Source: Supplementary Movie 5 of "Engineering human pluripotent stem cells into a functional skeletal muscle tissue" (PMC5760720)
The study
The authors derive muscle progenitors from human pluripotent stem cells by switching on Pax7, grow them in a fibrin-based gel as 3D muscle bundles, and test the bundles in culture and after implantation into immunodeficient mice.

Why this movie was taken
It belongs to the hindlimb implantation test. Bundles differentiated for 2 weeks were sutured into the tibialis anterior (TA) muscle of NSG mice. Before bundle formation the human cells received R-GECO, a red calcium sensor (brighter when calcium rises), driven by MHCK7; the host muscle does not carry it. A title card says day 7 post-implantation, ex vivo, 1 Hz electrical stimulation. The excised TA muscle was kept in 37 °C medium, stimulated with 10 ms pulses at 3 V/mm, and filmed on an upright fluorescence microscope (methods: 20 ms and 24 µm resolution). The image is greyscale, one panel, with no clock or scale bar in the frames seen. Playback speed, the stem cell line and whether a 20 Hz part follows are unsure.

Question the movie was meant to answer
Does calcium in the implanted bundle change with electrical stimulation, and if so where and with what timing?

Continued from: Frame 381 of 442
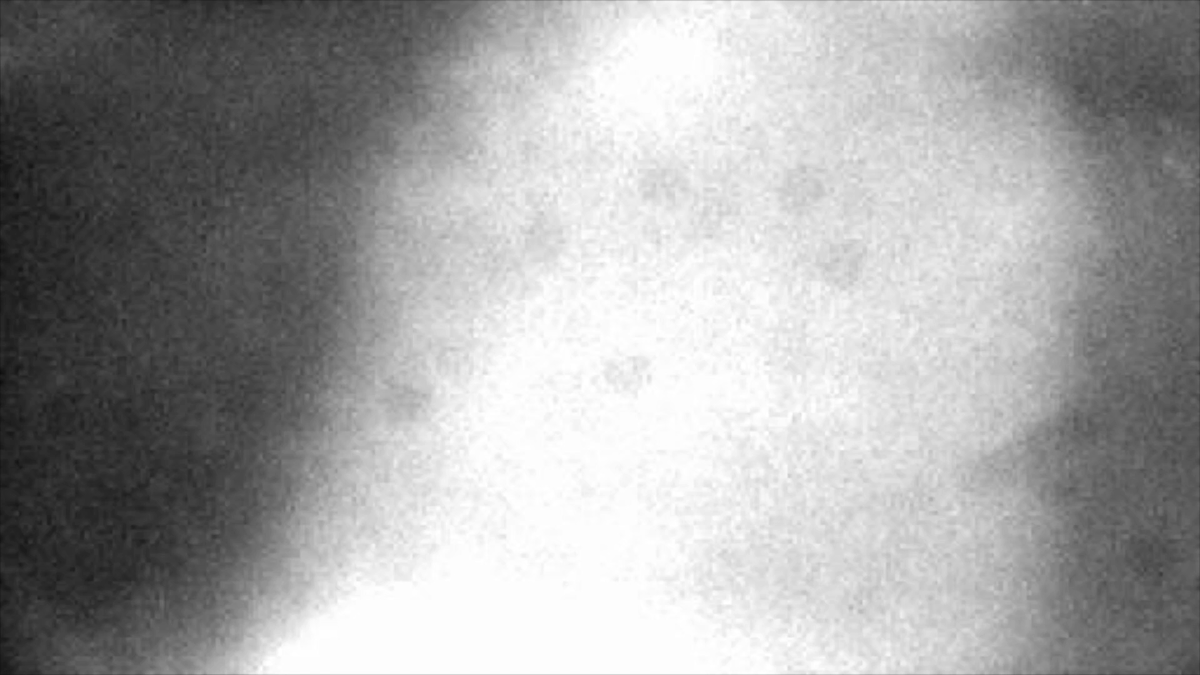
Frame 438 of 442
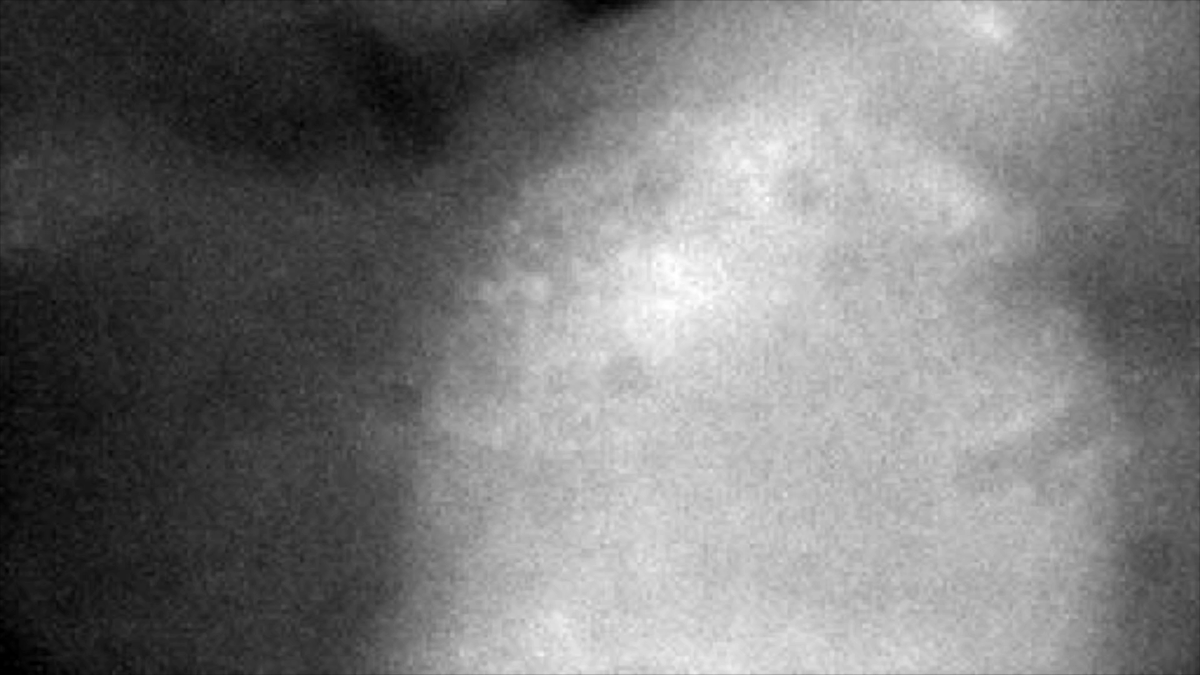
The graft sustains calcium through a second tetanus and then falls quiet as the muscle recoils, again showing release and SERCA reuptake in near balance until stimulation probably stops at about frame 428. R-GECO stays high from 381 until then, about 50 frames after onset and longer than the first plateau. The tissue again slides sideways and slightly back, and the graft dims along one border while it brightens along the other. Displacement therefore explains much of the shrinking saturation, although weaker release or bleaching could add to it unseen.

From 429 graft R-GECO falls to its resting level by about 435, and the puncta begin to reappear. The host-side flank dims far less, so fading fibre calcium explains most of the drop, although moving tissue contributes at the end opposite the puncta. The pull is released alongside this fade, if anything slightly ahead: at 432 about half the R-GECO rise remains but only a third of the pull. R-GECO lets go of calcium slowly enough to cause such a lag, and quickly relaxing host fibres could also explain it. The tissue then runs past its resting position by about half a twitch's excursion and is still displaced at 438.

The implanted human fibres thus appear excitable enough to follow 1 Hz beats and sustain two tetani, without showing innervation or their share of the force.

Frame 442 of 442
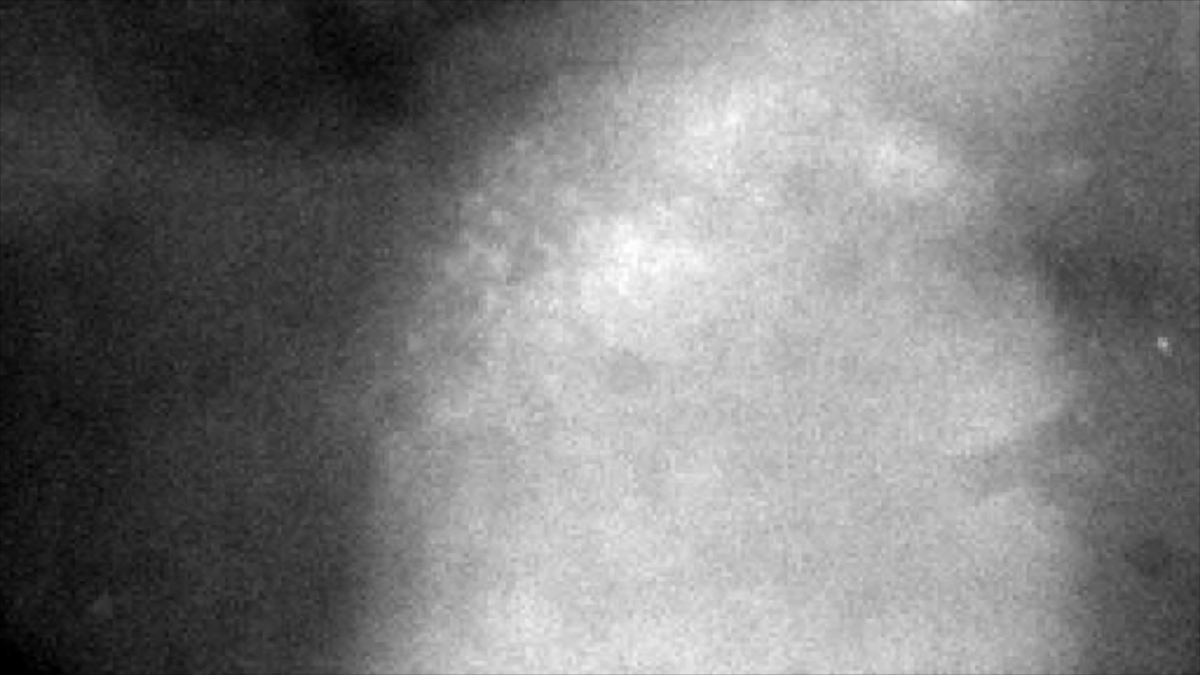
The graft stays quiet while the muscle is still recovering from its second tetanus, so calcium has again mostly cleared before the tissue settles. Graft R-GECO remains within about 3% of its frame 438 level, without a new release. Meanwhile the bright patches, graft borders and a speck entering view beside the graft all keep shifting the same way without clearly slowing. They are coming back toward rest from the far side, since the recoil had carried the tissue past its resting position and off to one side, as it did after the first train.

The nearly steady signal during this movement shows that displacement alone need not change graft brightness much, and supports the earlier collapse being calcium removal, probably by SERCA. The continuing movement probably reflects viscoelastic recoil and uneven relaxation across the muscle, perhaps including host fibres that relax at different rates. The puncta look clearer again at the last frame, but the movie ends before the landmarks settle, still displaced from where they lay before the trains, so full return to resting length is not shown.

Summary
Human graft fibres carrying R-GECO brighten when calcium leaves the sarcoplasmic reticulum and dim as it is cleared, mainly by SERCA in skeletal muscle generally. In the 1 Hz section, graft R-GECO rose with four twitches, starting at frames 112, 140, 166 and 194, 26–28 frames apart (about 1 s if playback is real time). Half of each rise faded in about 75 ms and most within a few frames, somewhat before the tissue finished returning, and the graft stayed quiet between beats.

After the 20 Hz title card (frame 209), the graft rested through 299–306. At 307–308 the muscle contracted strongly and R-GECO jumped, then stayed high to 348, as expected when release summates faster than reuptake, while the tissue slid sideways. R-GECO collapsed from 349 to about 352 as the pull was released; the tissue then overshot its resting position and crept back. After a quiet interval, a second tetanus began at 379. R-GECO remained high to about 428 and had fallen by 435; the tissue overshot again and was still returning when the movie ended at 442.

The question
The movie answers this partly, but strongly. Calcium in the graft very probably changes with stimulation: brief rises at 1 Hz (frames 112–116, 140–143, 166–170, 194–197) and sustained plateaus at 20 Hz (307–348, 379–428). The rises spread broadly through the graft, while the dark host-side flank gains only about a quarter to a third as much, perhaps from scattered light. Regular spacing and quiet rests favour evoked release over spontaneous firing. Motion alone is a poor explanation: R-GECO stays high while the tissue slides during each train, and is back at rest level while the tissue is still far from its place afterwards. The same kind of bundle in culture, with a GCaMP6 sensor and much less bulk movement, also flashes with each 1 Hz pulse and holds a plateau at 20 Hz (Supplementary Movie 2). No pulse marker is visible, and brightening and movement begin within the same exposure, so latency cannot be measured. Motion, saturation and unresolved fibres limit local timing and amplitude. The movie shows neither innervation nor how much force human fibres produce.

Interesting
1. R-GECO leads the tissue slightly after twitches but not after tetani, when the pull is released with the fade or just ahead of it. R-GECO1 itself takes about 120 ms to lose half its signal at room temperature (PMC3586699), so the sensor may lag true calcium, and fast host fibres may set the movement. The timing is fairly certain, the cause is not. A spectrally distinct sensor in host fibres, with force recorded and with contraction blocked, would separate graft calcium from host relaxation.

2. After each train the tissue overshoots its resting position and lies to one side, and a small sideways offset remains at 378. Viscoelastic recoil, uneven relaxation across the host muscle, or parvalbumin saturation slowing part of it (PMC9138604) could explain this; I cannot choose. Imaging the whole muscle with surface markers, at several train lengths and rests, would test them.

3. Rounded puncta cluster near one graft end and keep steady brightness at rest. They could be sensor-rich myotubes seen end-on, rounded damaged cells, or autofluorescent macrophages or debris; I cannot choose. Spectral imaging, then sections stained for human nuclei, dystrophin, R-GECO and macrophages, could identify them.

